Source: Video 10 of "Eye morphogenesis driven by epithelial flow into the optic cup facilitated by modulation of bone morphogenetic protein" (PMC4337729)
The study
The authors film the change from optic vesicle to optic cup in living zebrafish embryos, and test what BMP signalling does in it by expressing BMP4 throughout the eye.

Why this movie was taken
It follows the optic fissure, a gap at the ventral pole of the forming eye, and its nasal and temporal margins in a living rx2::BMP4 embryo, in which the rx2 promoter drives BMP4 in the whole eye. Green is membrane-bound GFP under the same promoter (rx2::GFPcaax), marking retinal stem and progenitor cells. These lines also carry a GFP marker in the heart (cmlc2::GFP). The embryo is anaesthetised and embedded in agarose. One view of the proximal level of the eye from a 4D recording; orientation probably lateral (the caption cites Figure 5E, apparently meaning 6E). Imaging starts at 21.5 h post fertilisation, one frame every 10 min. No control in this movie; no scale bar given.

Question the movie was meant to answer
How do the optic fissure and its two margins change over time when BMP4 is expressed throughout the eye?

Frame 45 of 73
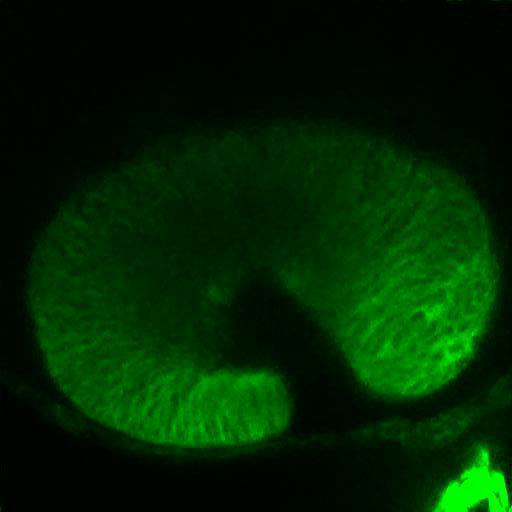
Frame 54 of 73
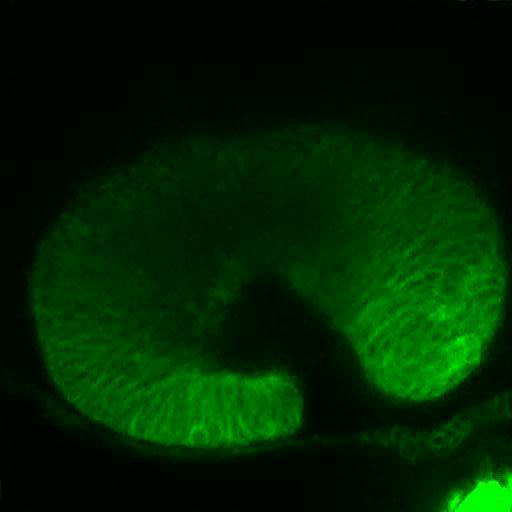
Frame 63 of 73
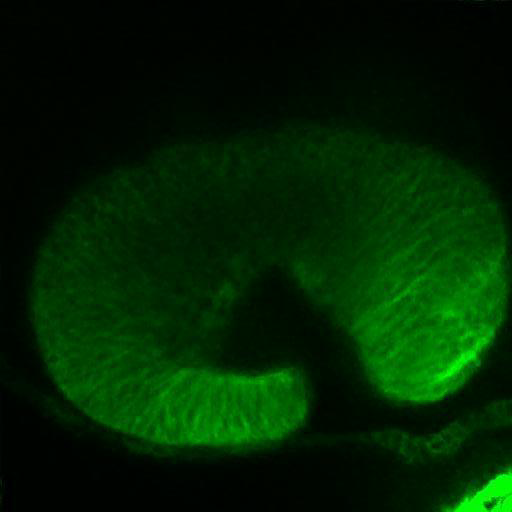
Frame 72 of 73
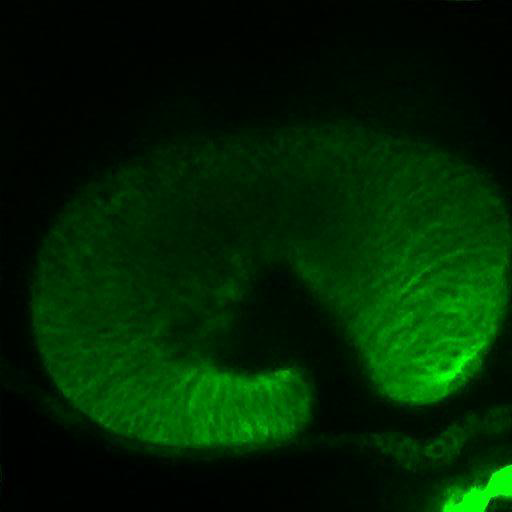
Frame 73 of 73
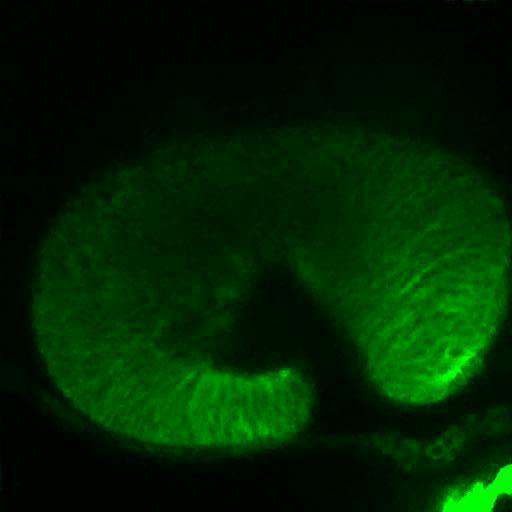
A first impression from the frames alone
A membrane patch becomes a lasting streak beneath a dim outer rim, suggesting a retained two-layer fold. Seen: in frames 46-52 the outer edge carries bright oblique cell outlines. In frame 54 these form a compact, angular patch, and by frame 56 the patch is a line parallel to the surface. The line then lengthens, thickens and stays in place to frame 73, with a thin dimmer rim outside it. Known: lens-averted tissue normally leaves this position by flowing into the neural retina, and cells outside the neural retina lower rx2 reporter expression. Inference: the streak may be an apical interface between a thick progenitor layer and a thin outer layer that stayed outside the cup. The onset within about 20 min is faster than expected for slow tissue flow, so local flattening or realignment of a few cells, or a fold tilting edge-on, may have produced it.

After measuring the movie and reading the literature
Bright streak under the eye's folded edge
In one fish eye flooded with the signal BMP4, a bright line builds up slowly under the outer surface of one fissure edge; whether it is the seam of a tissue fold or just crowded bright cells cannot be told from this movie, and the failed inflow of tissue behind either reading is already described by the authors.

First, what failed or could not be done. The idea that the streak is a seam under a thin outer layer needs cells in that layer, apical markers and a stack. Markers and stack are unavailable. A cell-outline detector found none in the rim in 18 of 18 late frames, no more than a control stretch of edge, although it finds outlines deeper in the same lobe and around the Video 9 seam. My by-eye impression of rim cells in 4 of 8 enlarged frames is therefore not confirmed. I cannot say what the streak is.

What is seen, in one embryo and one plane: the temporal fissure margin is bulky and fails to advance, and a bright streak runs beneath its outer surface. It stands more than 1.5 times above deeper tissue in 18 of 18 frames from 56 on, 1 of 29 between 27 and 55, and 0 of 26 before. It rises while the nasal wall fades, and it is printed, unmarked, in Fig 6E.

The first reader's timing is wrong: a band of the same direction and depth is well formed by frame 28, and frames 52-58 are a modest step. The dim rim is mostly edge roll-off that is the same in frames 1-73; tissue just outside the streak is as bright as the interior.

Two readings are nearly level. The seam reading (42%) rests on the streak's constant depth, on a seam at a distal level of this recording (Fig 6D), and on one control eye in which the seam approaches the surface as the outer layer is used up. Against it, the streak lies about 4% of eye length deep, the Video 9 seam about 10%, and a separate patch at about 11% here could be the seam. The retained layer is also drawn thick proximally. The rival (40%) is a crowd of rx2-high cells in the displaced margin; Fig 6C shows such a bright outer band. The streak is absent in 0 of 2 other BMP4 movies' planes, that is, it was found in neither, but neither shows this level.

Little is new. The paper reports that lens-averted retina stays in the RPE domain, with the undifferentiated rx2 domain at its tip, and that the temporal margin fails to extend. A later paper reports the same arrested flow. Only the streak's own time course is unreported.

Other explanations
(1) Crowded or tangentially turned rx2-high cells of the displaced temporal margin, no seam (about 40%). For: Fig 6C shows a very bright rx2::GFPcaax band along the outer temporal margin; text puts the undifferentiated rx2 domain at the tip of the persisting lens-averted domain; the deeper patch already fits the seam; no rim cells detected; late region broad, 33-40 px. Against: line narrow at frames 56-62; by-eye outlines outside it at 72-73. Untested: rx2 level or cell orientation in this plane.
(2) Basal surface seen edge-on (about 9%). For: laminin lines the outer temporal surface (Fig 6C); Video 9's lens-facing surface makes a bright line, 218 against about 100-110 inside. Against: that line is at the surface, this streak 18-20 px beneath.
(3) Focus drift, display or bleaching (about 9%). For: lateral drift, single plane. Against: rise over hours, fixed depth, rise against fading tissue.
(4) Abrupt fold within 20 min: not supported; band already present by frame 28.

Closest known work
Nearest opened: PMC4337729, same embryo: retained, folded lens-averted neuroretina in the RPE domain, distal seam, and the streak printed unremarked in 6E. Left as new: only the description and timing of that streak. PMC6395882 (opened, passages): cites rx2-driven bmp4 proximal and distal movies (its S13, S14, not viewed), arrested temporal distal flow, largely absent temporal perpendicular flow; heat-shock bmp4 gives 'large ectopic putative neuroretinal domains'; no streak in the passages read. PMC8530511 (opened, passages): with microtubules disrupted, outer-layer cells accumulate at the hinge, suggesting a rim involution defect; different manipulation. PMC5380436 (abstract opening from search only, not opened): active epithelial migration into the retinal neuroepithelium.

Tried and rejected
Sudden onset at frames 52-56. Separate dim layer. Rim cells: a first ring fit landed on the eye edge; a second detector with a positive and a control region found no excess, so my earlier by-eye support is withdrawn as evidence for the seam. Rounded profiles inside the streak at 72-73 were detected but such profiles are equally dense earlier, so they are not used. The mask lost the dim nasal half in many frames; fixed boxes were used instead, the nasal-margin box being discarded as confounded by growth and drift. Bright-region output near row 440 in frames 8-16 is heart signal and was discarded.

